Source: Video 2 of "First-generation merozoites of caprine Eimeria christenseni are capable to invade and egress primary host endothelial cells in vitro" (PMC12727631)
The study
The authors infect primary bovine umbilical vein endothelial cells (BUVEC) with sporozoites of the goat parasite Eimeria christenseni (strain GC), follow growth into large macromeronts, and study the first-generation merozoites these release.

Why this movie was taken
To follow free merozoites I and their contacts with host cells shortly after release, from day 18 post infection onwards, in the same infected monolayer. Single-panel, greyscale live imaging on an inverted microscope with a stage-top incubator; no fluorescent marker is described. The contrast looks like phase contrast, but this is not stated. Whether this culture received the extra 10 mM glucose used in some cultures is not stated. The methods give one image every 75 ms, the figure legends every 750 ms, so timing is uncertain. No clock or scale bar is visible in the frames supplied.

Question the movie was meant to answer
How do individual merozoites move and interact with host cells, and does any merozoite change its position relative to a cell (outside or inside) during the recording?

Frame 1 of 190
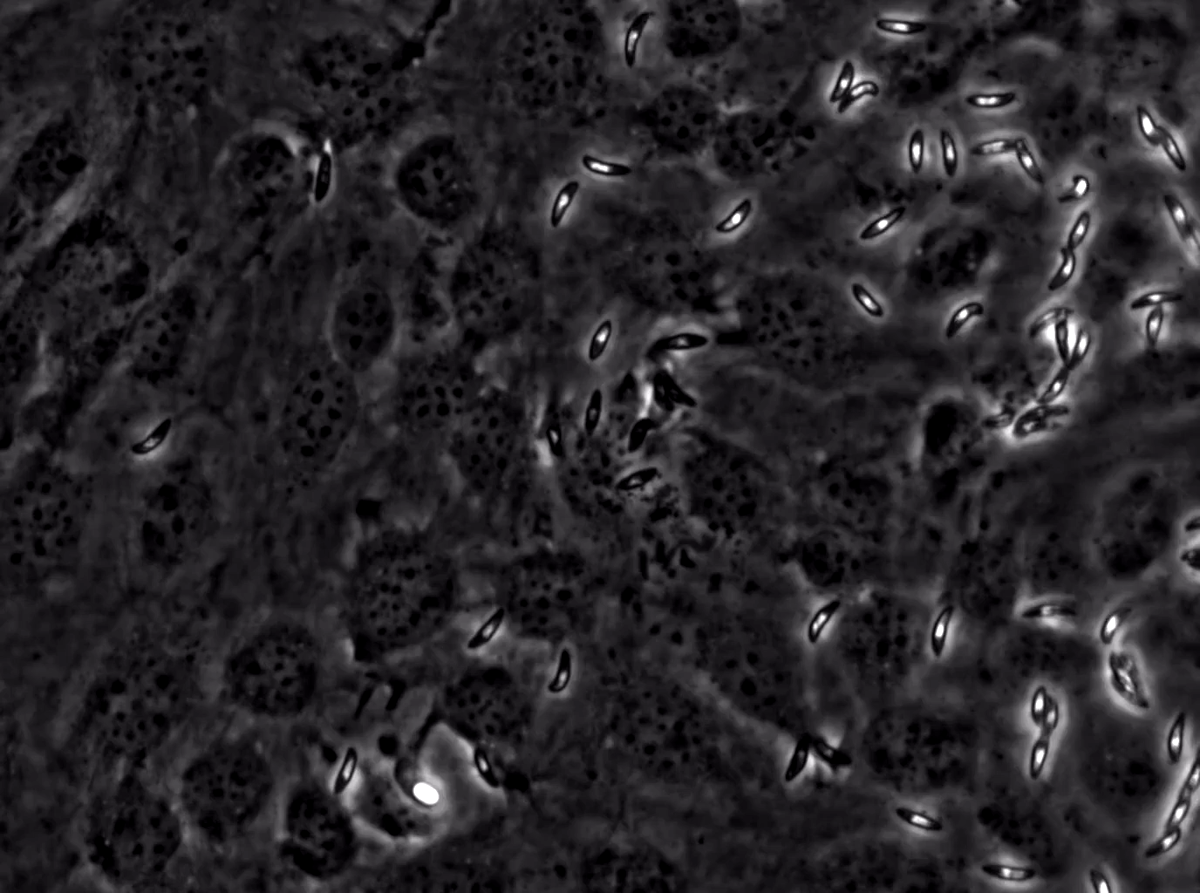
The system is a monolayer of bovine endothelial cells sharing its surface with first-generation *Eimeria christenseni* merozoites. Each flat host cell shows a large nucleus speckled with dark nucleoli, while the merozoites are slim, slightly curved and tapered, the polarised shape of an apicomplexan zoite. In related parasites, adhesins secreted at the apical end are drawn rearward by an actin-myosin motor beneath the membrane. This drives gliding, and during invasion it pulls the zoite through a tight junction into a vacuole made largely from host membrane. The movie asks whether these merozoites glide, probe host cells, and cross into or out of them.

At this moment, dozens of merozoites have already left their meront, and no intact macromeront is in view. They are densest on one side of the field, perhaps nearer a release site or simply where they settled. Many lie singly, while others touch in pairs or end-to-end chains, possibly collecting along cell borders. Most have strong halos, which suggests they lie on the cells. A central group looks darker with weaker halos and may be inside or beneath a host cell, though focus could also explain this. A few are sharply bent, which would fit active flexing, but one still cannot show movement or prove invasion.

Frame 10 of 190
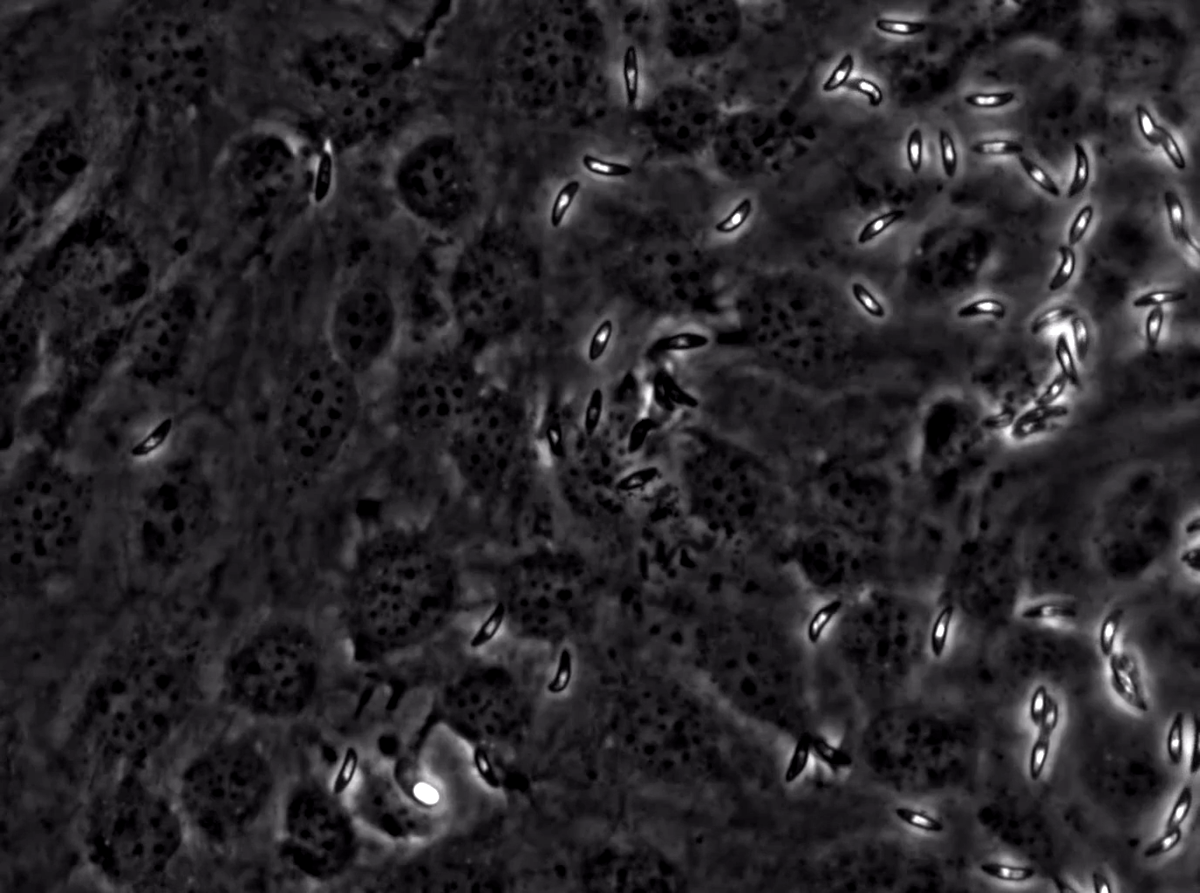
A few merozoites are moving under their own power while most rest. Host nuclei and nearby merozoites hold still, so medium flow or stage drift cannot explain these separate movements. One zoite near the upper edge travels lengthwise by most of a body length, straightening from a crescent as it goes, which fits gliding. If it works as in related parasites, adhesins gripping the host surface are being pulled rearward. Another slides lengthwise along the crowded chain by about half a body length without leaving it, and one of an end-to-end pair advances toward a neighbour.

Other movements are changes of posture. The compact, hooked merozoite above the chain opens into a full-length crescent, supporting the earlier idea of active flexing, although tipping down from an upright position could look similar. A lone zoite swings around to a new heading with little net travel. Such bending and pivoting may help the apical end sample the host surface. The darker central group stays put, and no merozoite visibly enters or leaves a cell.

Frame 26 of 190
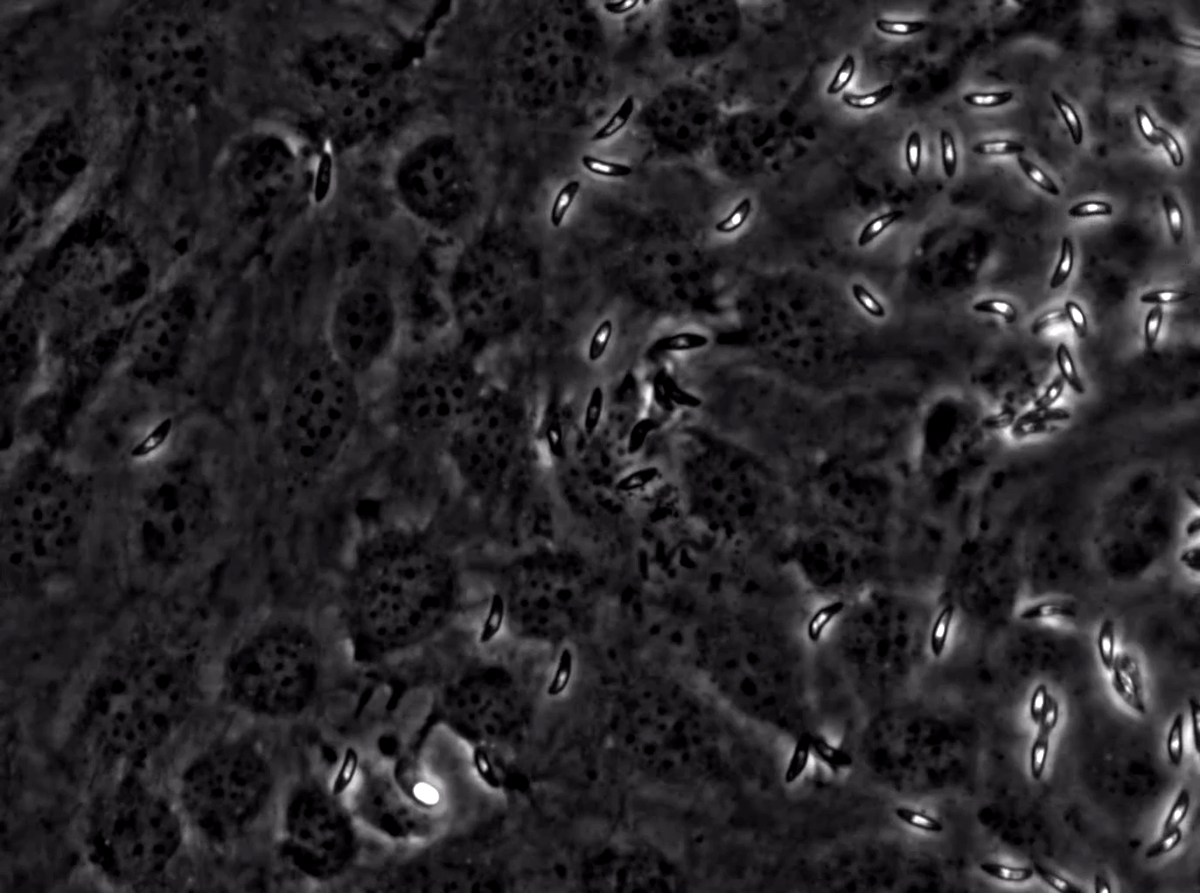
A small subset of merozoites is travelling while most stay parked. One crescent near the crowded chain glides steadily along its long axis by about a body length, which fits continuous rearward traction rather than random jostling, since its neighbours and the host nuclei stay still. Another advances more slowly while turning between host nuclei, and one member of a touching pair leaves the field.

The zoite beside the glider's starting point first rests, then swings through a large angle with little net travel, so quiet merozoites can switch on. A sharply hooked merozoite near the upper pair swings around and opens into a smooth crescent while staying close to its partner. This strengthens the case for active bending, probably motor force working against the stiff subpellicular microtubule cage that such zoites have in related parasites.

The movers keep their halos and show no constriction typical of entry, so they appear to be crossing host surfaces. The darker central group keeps its place, but the outer end of one of its darkest members begins a slow swing, so that zoite is alive rather than inert.

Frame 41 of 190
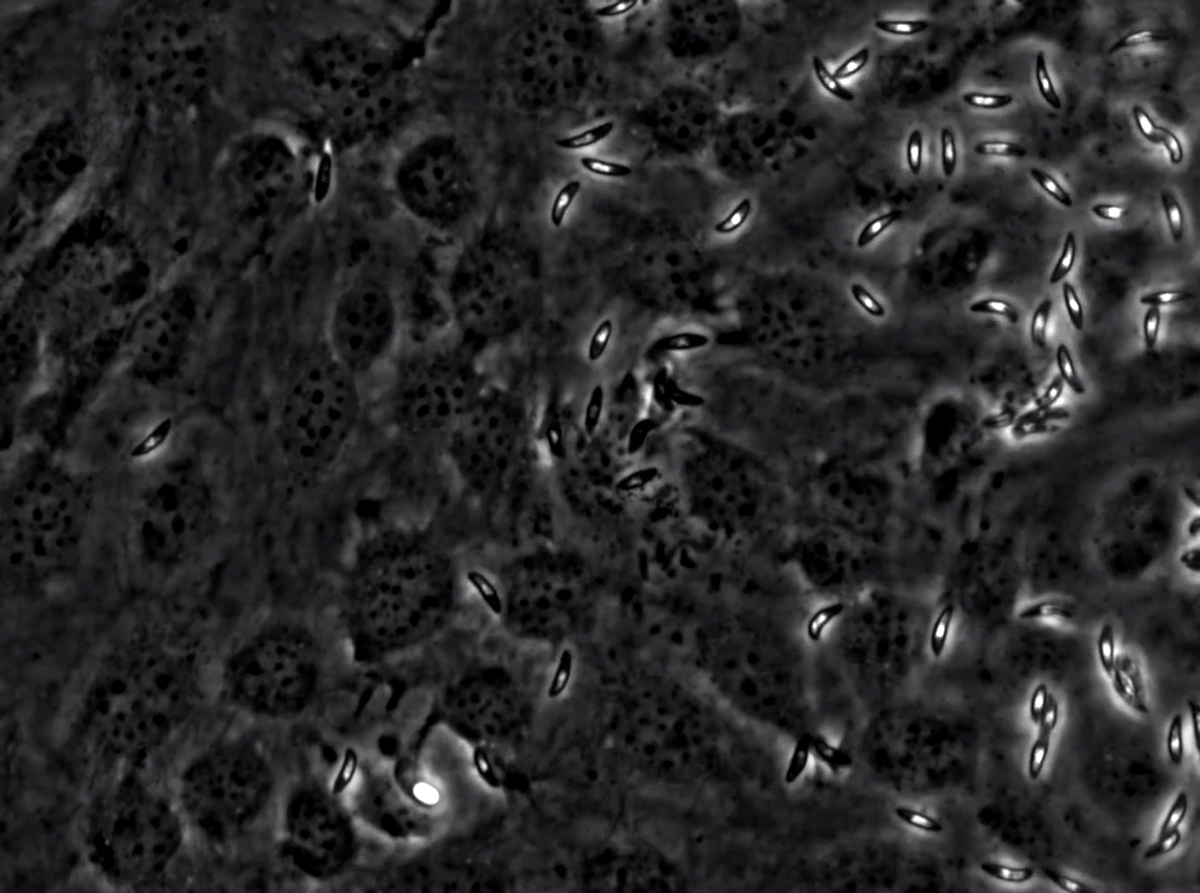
The merozoites are switching in and out of movement independently, and contact with a neighbour does not stop them. In the upper pair, one crescent slides along its own curve past its partner's end, ending about half a body length or more away and pointing in a new direction. Such a curved path fits traction along a bent body, as in the circular gliding of related zoites. A nearby zoite glides lengthwise more slowly, and one of an end-to-end pair slips away from its partner, so these contacts are probably loose.

Other zoites mainly reorient. One left of the dense group swings early and then rests; another between host nuclei creeps and turns slowly, then swings sharply and advances late. Beside the crowded chain, a blurred zoite pivots upright and sharpens, perhaps settling from a tilted attachment onto the host surface. Another shifts slightly and looks shorter, perhaps tipping one end upward.

The movers keep their halos and none shows an entry constriction. The darker central group stays in place apart from the continuing slow swing of one dark member, so this interval shows surface exploration, not invasion.

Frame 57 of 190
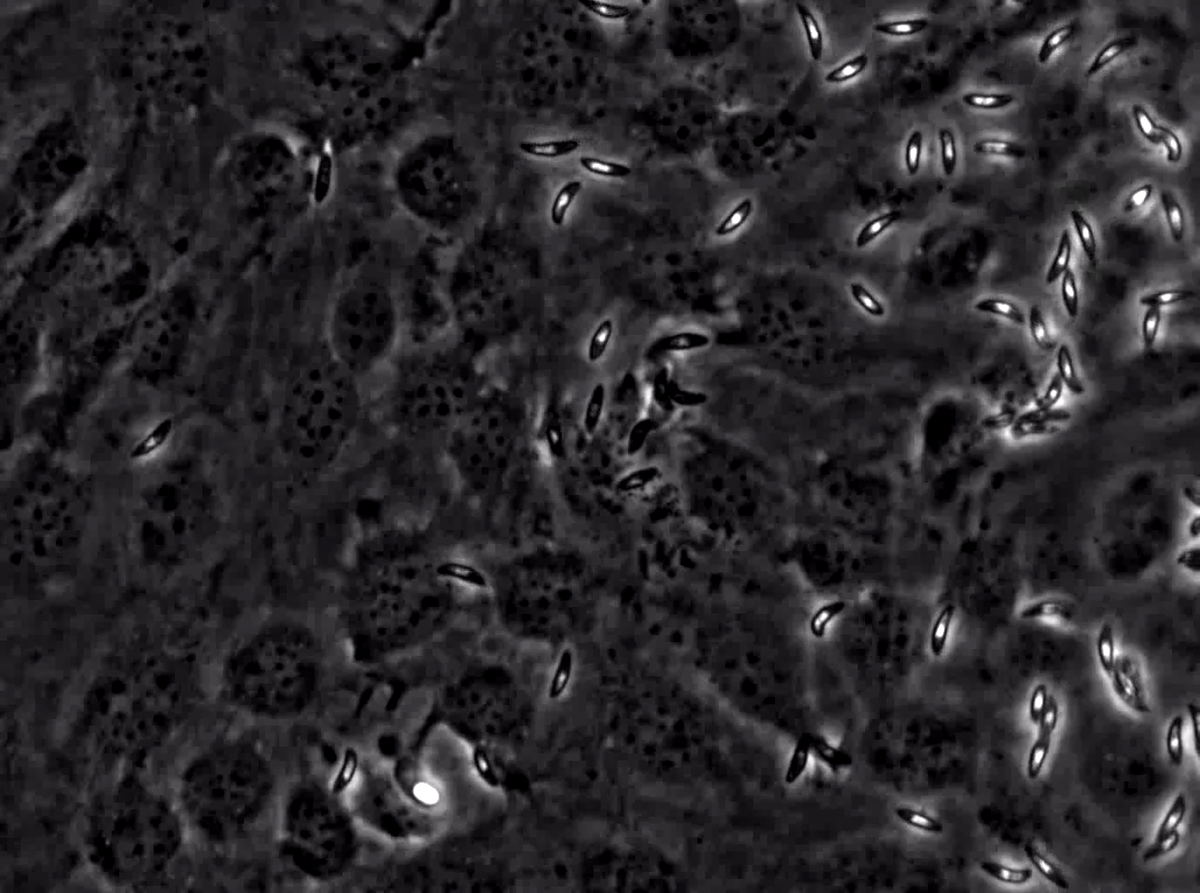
Several merozoites are actively rearranging their contacts across the host surface, while the host nuclei and the darker central group hold nearly still. One crescent glides lengthwise for about a body length toward the crowded chain, steepening its heading, then slows as it draws alongside the uppermost member. Chains can therefore gain members by migration, not only by settling after release. The slowing may reflect contact, a cell border or simply an ordinary pause.

The zoite that had swung around between two host nuclei turns further and glides over half a body length, still well haloed, until one end reaches the rim of a nucleus. In the upper V-shaped pair, one partner slides out along its own axis while the other shifts and turns less, strengthening the idea that these contacts are loose. A crescent in the trio beside a host nucleus also glides away from its neighbours, rotating slightly.

Beside the chain, a short, bright zoite swings around, blurs, and reappears compact about half a body length away. This fits pivoting on a tilted attachment with one end raised. No constriction or lasting halo loss indicates entry.

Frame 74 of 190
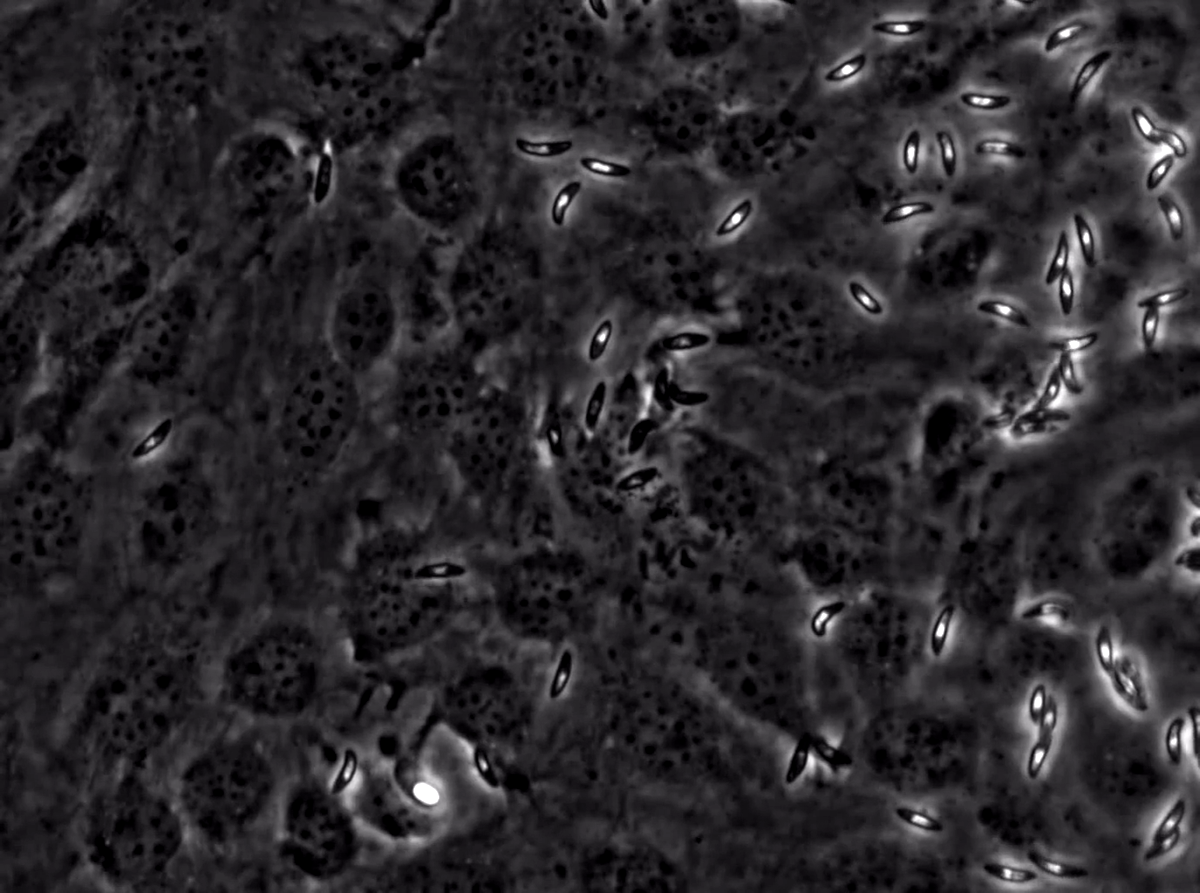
The zoite that had pivoted upright beside the crowded chain now moves onto the chain. It swings steadily from steep to nearly crosswise while advancing about half a body length, and ends lying across the tip of the uppermost member of the chain's lower part, perhaps partly over it. Combined turning and advance fits motor-driven traction along a curved body, although uneven grip at one end could also swing it. The crescent that had glided up to the chain stays parked alongside, so its stop still holds.

The compact, bright zoite nearby lengthens into a sharp crescent, then glides to the lower end of a bent pair. This supports the tilted-attachment reading: probably it lies down, gains more adhesive contact, and then moves.

Other starts are unsynchronised: a crescent beside a host nucleus turns and advances mainly late, while one farther out turns first and then slips lengthwise. The zoite at the rim of another nucleus slides its leading end slowly over that nucleus. This suggests control within each zoite or local differences in grip. No entry constriction appears, and the darker central group keeps its place.

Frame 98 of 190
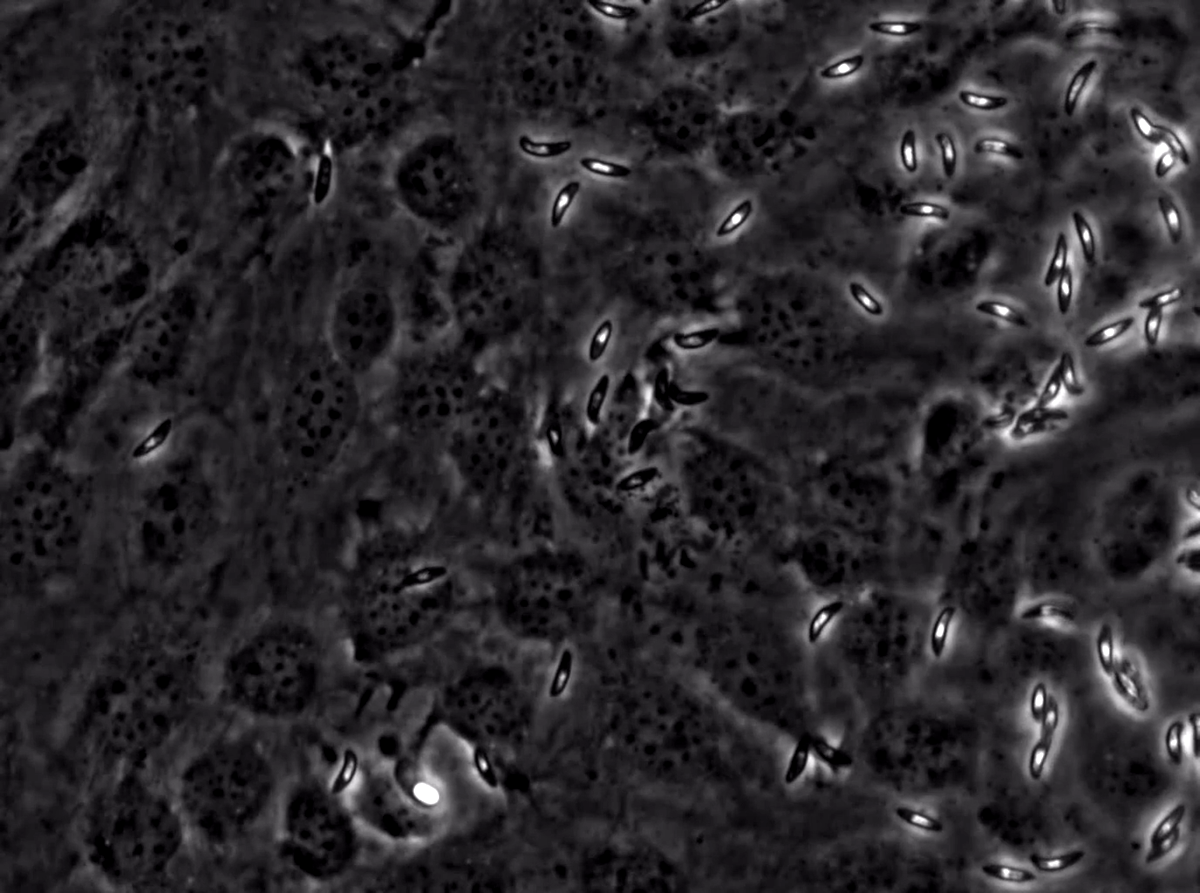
The merozoite that had come to lie across the crowded chain glides off it again, so that contact was temporary. It leaves early, moving about three-quarters of a body length along its axis, and then rests short of a touching pair. The neighbouring zoites stay in place, which fits a short burst of its own traction, and neither contact nor release needs to involve entry.

Two zoites now hint at changes of depth. One creeps about a third of its length farther over a host nucleus; its halo weakens, its bright core dims, and its leading end looks slim among the nucleoli, as if the tip were slipping under or into the cell. At the edge of the central group, a light wedge widens behind a dark zoite that inches forward, as if a tight space were opening at its rear. Neither passage is proven.

A crescent beside another nucleus turns and advances slightly, then stops, and a hooked zoite opens midway without travelling, so posture and gliding can be uncoupled. One zoite at the upper edge of the central group shifts late by roughly a quarter of a body length; its darkest members stay put.

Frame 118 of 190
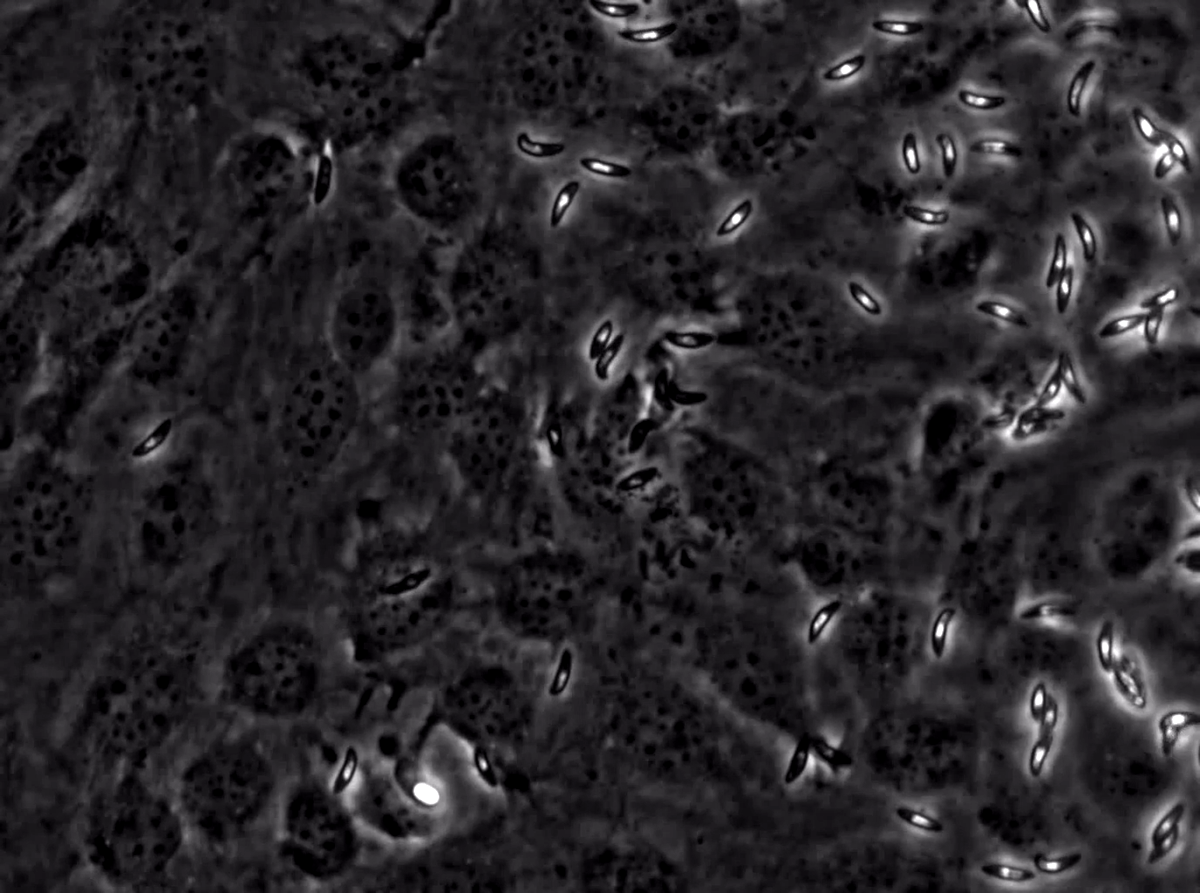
The central group loses a merozoite from its edge by active gliding, and the zoite leaves a light streak where it had lain. It stays nearly still at first, then travels about four-fifths of a body length in a short burst around mid-interval and comes to rest beside the next zoite along, with a brighter core and halo. The streak fits a narrow space emptied as the zoite slid out from beneath or within a host cell. A thinner cell region could also brighten it, and no constriction marks an exit. The darkest members stay put.

The zoite over the host nucleus does the opposite: creeping forward by a fraction of its length, it loses most of its bright core, while a parked neighbour stays bright. This fits sinking under or into the cell rather than a general loss of focus.

Elsewhere, a zoite at the upper border glides more than a body length while turning nearly crosswise. The zoite that had left the crowded chain resumes early and touches the pair it had stopped short of. Near the lower right, one of two neighbours swings across the other's end only late.

